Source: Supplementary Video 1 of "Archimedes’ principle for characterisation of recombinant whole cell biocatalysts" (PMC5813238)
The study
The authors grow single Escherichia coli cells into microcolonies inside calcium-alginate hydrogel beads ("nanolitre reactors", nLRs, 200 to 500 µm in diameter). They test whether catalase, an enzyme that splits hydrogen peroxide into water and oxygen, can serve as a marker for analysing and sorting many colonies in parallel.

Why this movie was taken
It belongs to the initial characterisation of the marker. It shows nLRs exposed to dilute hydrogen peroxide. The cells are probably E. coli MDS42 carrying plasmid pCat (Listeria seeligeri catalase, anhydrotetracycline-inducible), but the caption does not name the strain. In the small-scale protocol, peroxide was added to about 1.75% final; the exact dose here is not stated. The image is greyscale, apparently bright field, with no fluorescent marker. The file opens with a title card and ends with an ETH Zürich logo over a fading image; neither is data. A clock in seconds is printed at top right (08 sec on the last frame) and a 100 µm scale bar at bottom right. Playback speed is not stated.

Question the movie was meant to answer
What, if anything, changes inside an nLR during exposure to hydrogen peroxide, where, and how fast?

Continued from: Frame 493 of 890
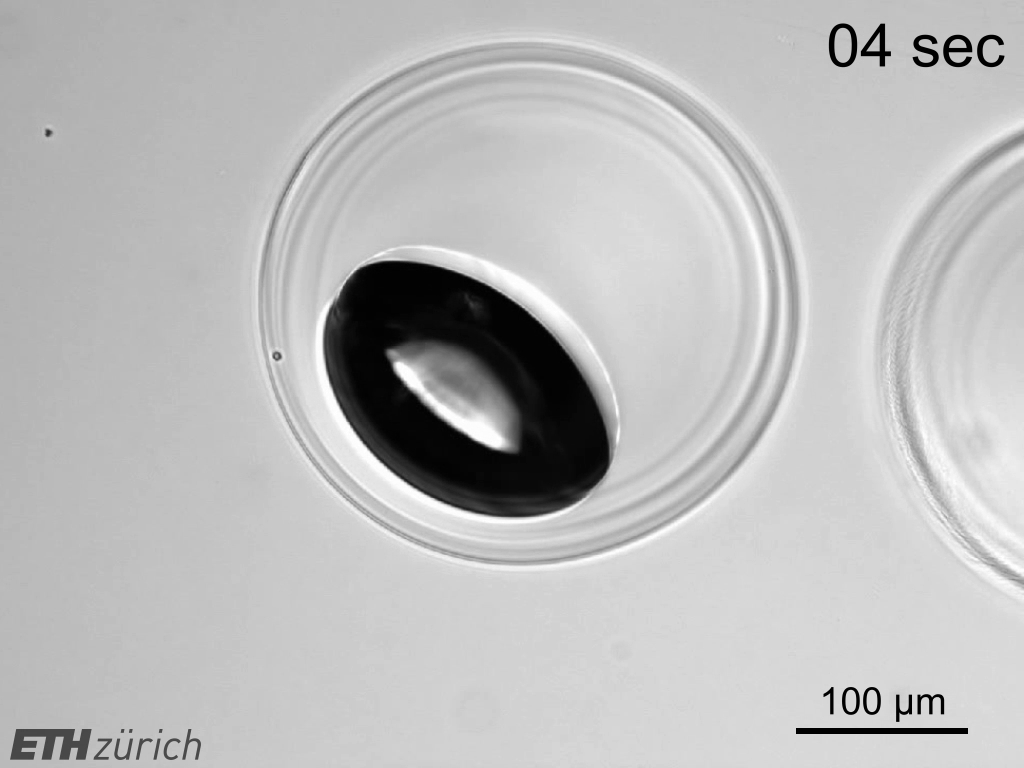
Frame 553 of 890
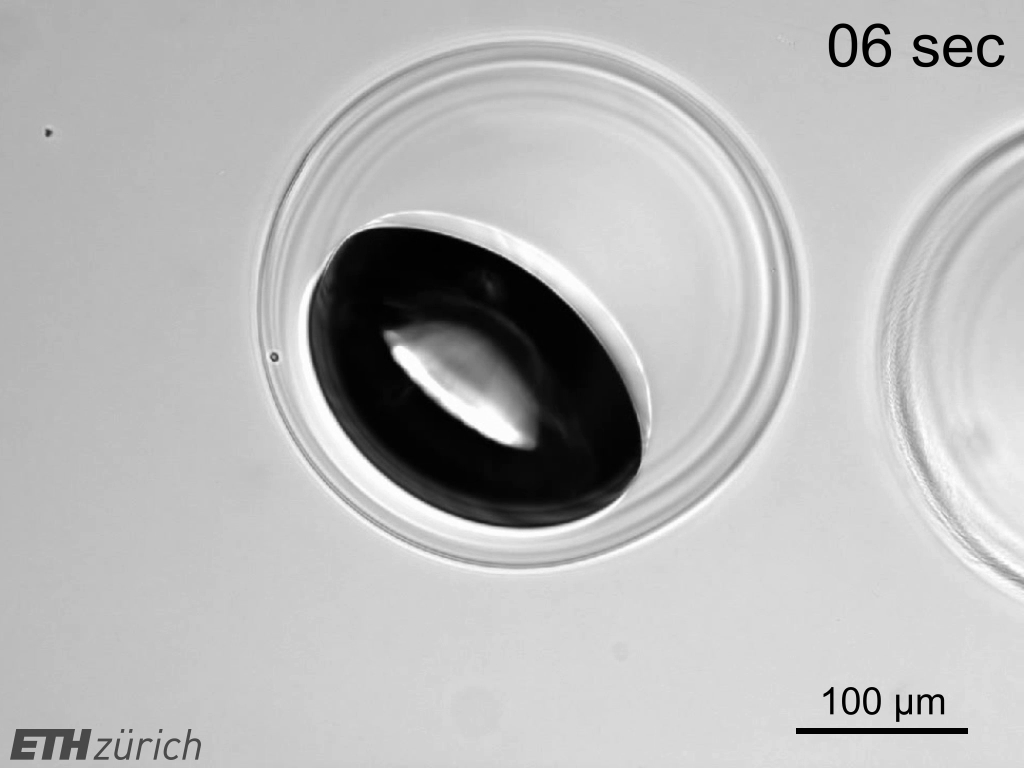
The colony's catalase is probably still producing oxygen at an undiminished rate. During 06 sec the cavity reaches about 217 by 145 µm, or 2.3 to 3.7 nL, still gaining roughly 0.4 to 0.6 nL per second. If about a thousand cells supply most of this, each releases some 10¹⁰ oxygen molecules per second. That probably takes at least tens of thousands of working catalase subunits, which suits induced pCat better than native enzyme alone, though cell number and dose are uncertain. Steady output also suggests the hidden colony remains wetted, since peroxide reaches it mainly through liquid; it does not show that the cells are alive, because enzyme from lysed cells would also work.

The alginate keeps yielding mainly inward, but the thin wall now bulges outward by about 5 µm in all, the far side by about 3 µm, and the rim beyond the cavity's ends is pulled in slightly. The rim spot moves out with the wall, so it is probably attached to the gel surface. The wall still holds and no gas escapes. Gas equals perhaps 15 to 23% of the bead's volume, still without visible lift.

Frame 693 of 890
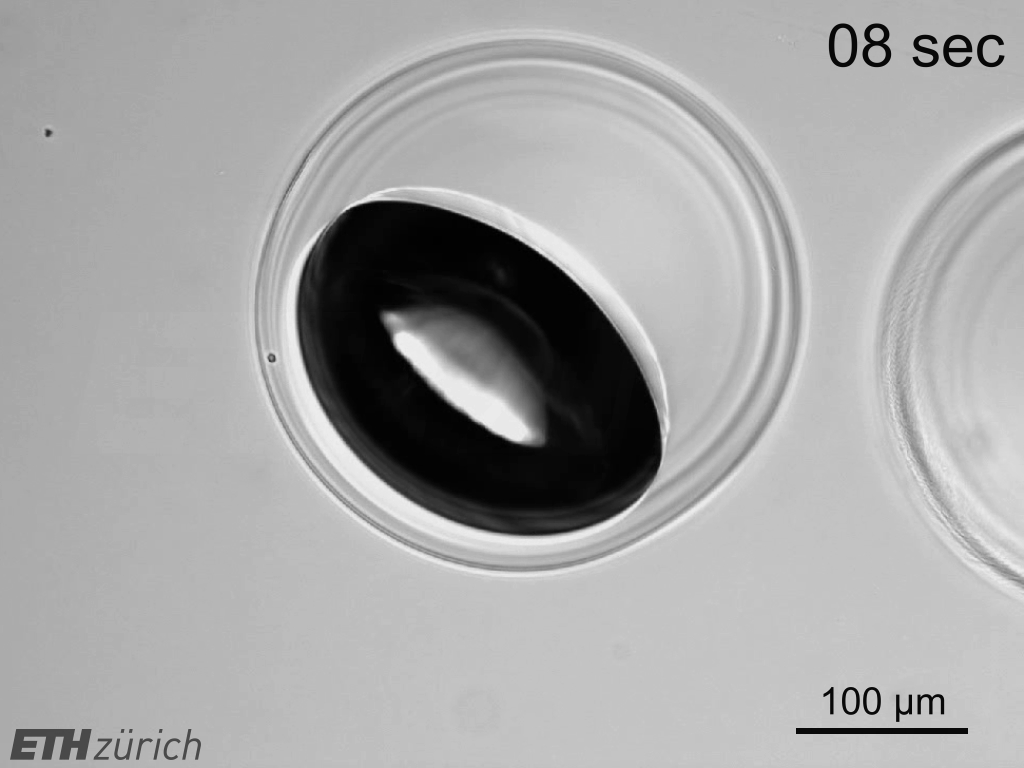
The colony's catalase probably keeps inflating the cavity until the recording effectively ends. During 08 sec, about 8.5 s after the first gas, the cavity measures about 240 by 160 µm, or roughly 3 to 5 nL, still rising by some 0.4 to 0.6 nL per second. The clock and cavity then stay fixed and the image begins to fade, so this is a held last frame, not exhausted peroxide or failing enzyme. At the protocol's dose, the visible oxygen accounts for only about 3 to 5% of the peroxide in a fully equilibrated bead, leaving ample substrate.

The alginate still yields mostly inward, but the thin wall, now about 25 µm, bulges 6 to 7 µm in all and retains the gas. The far side has moved out about 4 µm and the rim near the cavity's ends has been drawn in about 2 µm, so the whole bead is being stretched across the split. The wall probably stretches elastically, keeping oxygen with its parent clone.

Gas equals perhaps 20 to 30% of the bead's volume, yet no lift is seen. Local trapping is therefore clear; flotation, colony survival and dependence on pCat are not tested here.

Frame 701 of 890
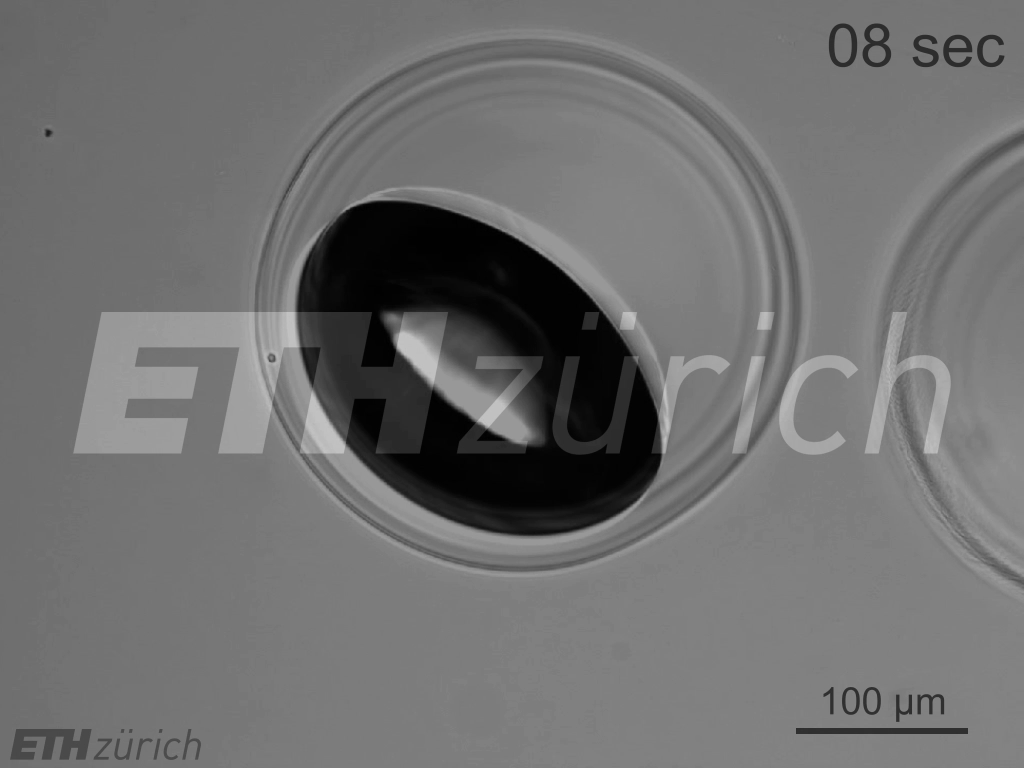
The colony and its oxygen cavity show no further change: the gas keeps exactly the same outline, the thin alginate wall keeps its thickness, and the clock stays at 08 sec while the image dims beneath the closing logo. This is the held last frame, so it says nothing about whether catalase slowed, the wall later tore or the bead eventually floated.

The answer to the movie's question therefore rests on the preceding 8 s. Gas first appeared at the microcolony's flank, grew as one enclosed cavity at a steady volume rate, and stayed within the bead that held the clone. The visible part of the neighbouring bead remained gas-free, but it is not a control: much of it is out of view, and whether its blurred patch is a colony is unknown. Catalase is the likely cause, but a matched colony without induced enzyme would be needed to separate pCat from the cells' own catalases.

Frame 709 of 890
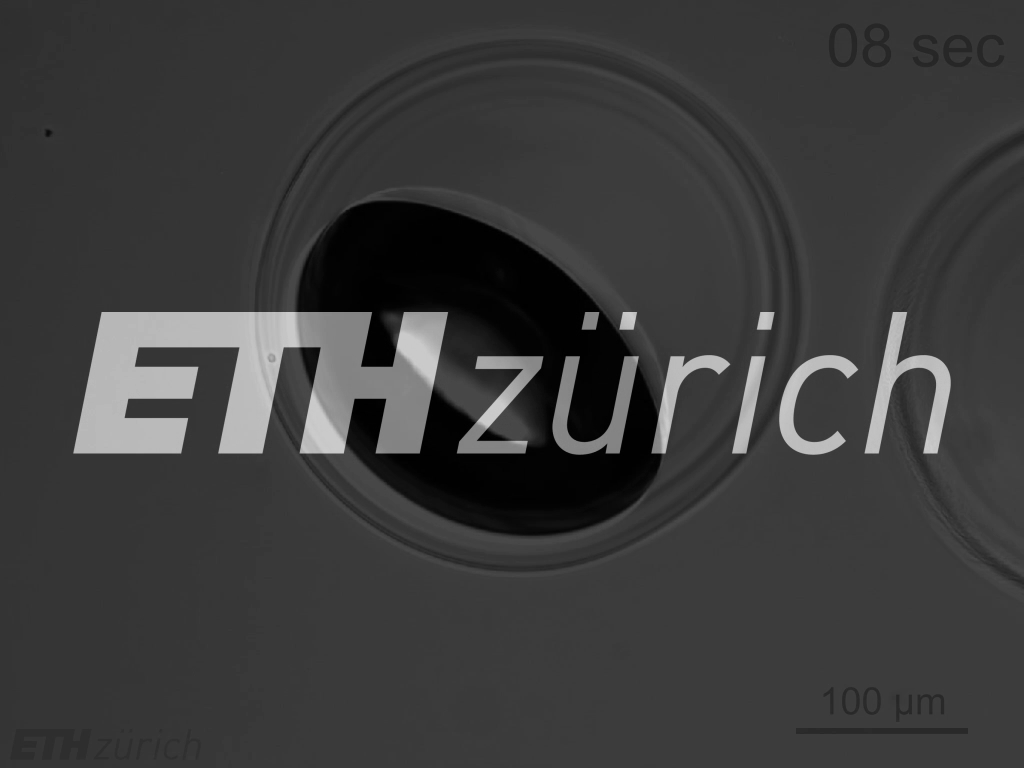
The colony and its trapped oxygen show no new change. The cavity's outline, the thin alginate wall and the attached rim spot all stay in place, and the clock remains at 08 sec while the held image fades further. The dimming comes from the closing sequence, so it carries no information about catalase activity, peroxide supply or the survival of the cells.

The microcolony itself is still hidden. The spindle-shaped clear patch inside the gas is roughly 120 µm long, far larger than the 16 µm colony seen before gas appeared, so it should not be read as the clone. It is probably light passing through the middle of the cavity, where the gas surfaces deflect it least. Whether the cells remain intact, or whether released catalase did some of the work, therefore stays open.

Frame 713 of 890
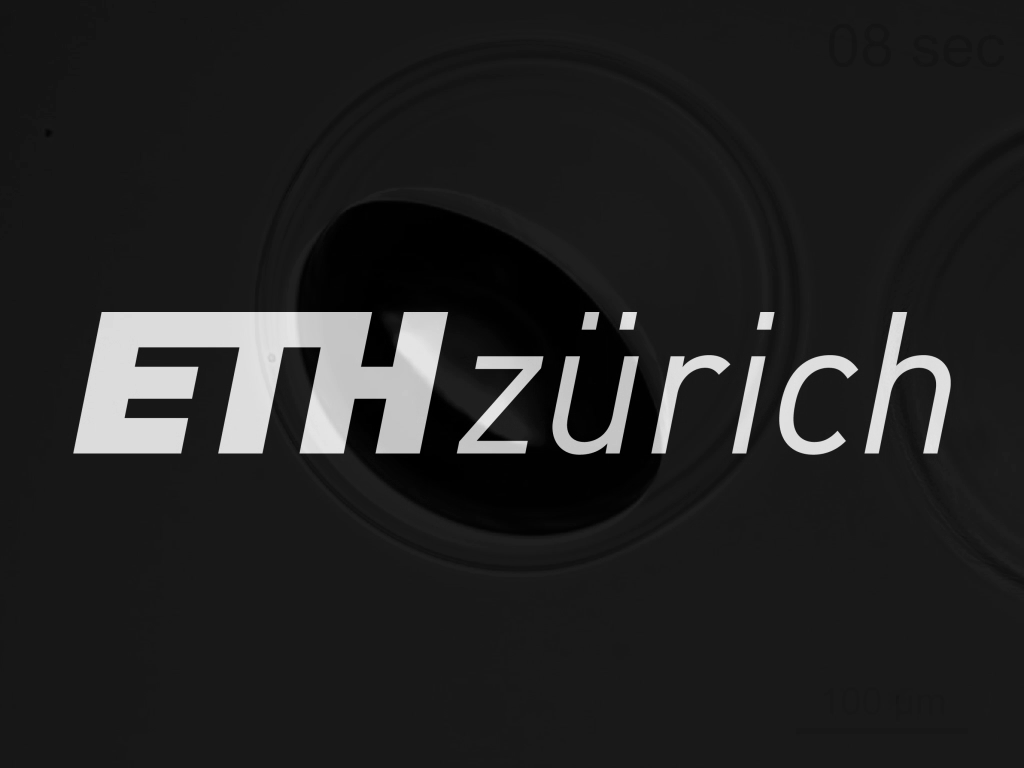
The colony and its oxygen cavity show no further change. The gas outline, the thin alginate wall and the rim spot hold their places and the clock still reads 08 sec, while the held image fades almost to black beneath the logo. The darkening is editing, so it tells us nothing about catalase activity, remaining peroxide or the state of the cells.

The evidence therefore ends with gas still accumulating inside an intact bead. The movie shows how quickly one clone can fill its own reactor with gas, but not how much oxygen the alginate can hold before it tears, nor when enzyme inactivation or peroxide depletion would slow production.

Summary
E. coli* grown from one cell forms a compact microcolony held by alginate, while peroxide and oxygen diffuse through the gel. Catalase in the cells probably splits incoming peroxide faster than oxygen can diffuse away, so oxygen comes out of solution as gas. Before the clock appears, the bead (about 310 µm) holds a grainy colony about 16 µm across in clear gel; this is mostly a held image, until a soft shadow enters beside the bead. At 00 sec a dark pocket of about 17 by 12 µm forms against the colony's flank, and within the same clock second it becomes a lens-shaped cavity of about 105 by 65 µm. The cavity reaches about 155 by 100 µm at 02 sec, 187 by 122 at 04, 217 by 145 during 06 and 240 by 160 by about 8.5 s. Its volume, very roughly 3 to 5 nL at the end, rises steadily. The alginate yields mainly inward. The thin wall bulges 6 to 7 µm and keeps the gas in, the far side moves out about 4 µm, and the rim near the cavity's ends is drawn in about 2 µm. The gas covers the colony, so cell survival is unknown.

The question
Gas, almost certainly oxygen, appears at the microcolony and grows into one enclosed cavity equal to roughly 20 to 30% of the bead's volume in about 8.5 s. Frame 345 shows the gas-free start, frame 393 the first gas at the colony, and frames 409 to 605 the growth. From frame 607 the image is held and adds nothing. The movie answers "what" and "where" clearly for this one bead, but "how fast" only partly. The growth rate after 00 sec is clear. The lag is not: gas follows the shadow by about 1.2 s if the playback speed was constant, which would suit diffusion over 65 µm of gel, but the shadow is not proven to mark peroxide. The movie does not test whether pCat is responsible, because no uninduced colony is shown, and no flotation is seen.

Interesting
First, the gas volume rises at about 0.4 to 0.6 nL per second from the first gas onward, without slowing. At the protocol's dose, diffusion to a 16 µm colony would support roughly 0.9 nL per second. Peroxide supply may therefore partly limit output, so strong clones might be ranked by colony size rather than catalase activity. Confidence is moderate, since dose and cavity depth are uncertain. Vary peroxide and inducer across colonies of measured size.

Second, the cavity stays flattened, with its long axis roughly parallel to the nearer bead surface, and the bead widens across it while narrowing near its ends, as expected of a crack being prised open. It could follow a weak layer left by inward calcium gelation, or simply reflect the colony's off-centre position. Confidence is low from one bead. Compare many colony positions and gelation methods, with fluorescent tracer beads in the gel.

Third, the bead's mean outline grows by only about 2% in radius, or some 5% in volume if depth followed suit, less than the gas volume requires. The alginate may be squeezing out water, which could carry peroxide or leaked enzyme with it, or bulging along the viewing axis. Confidence is low to moderate because depth is unseen. Image from the side, with a dye and a lysis marker.

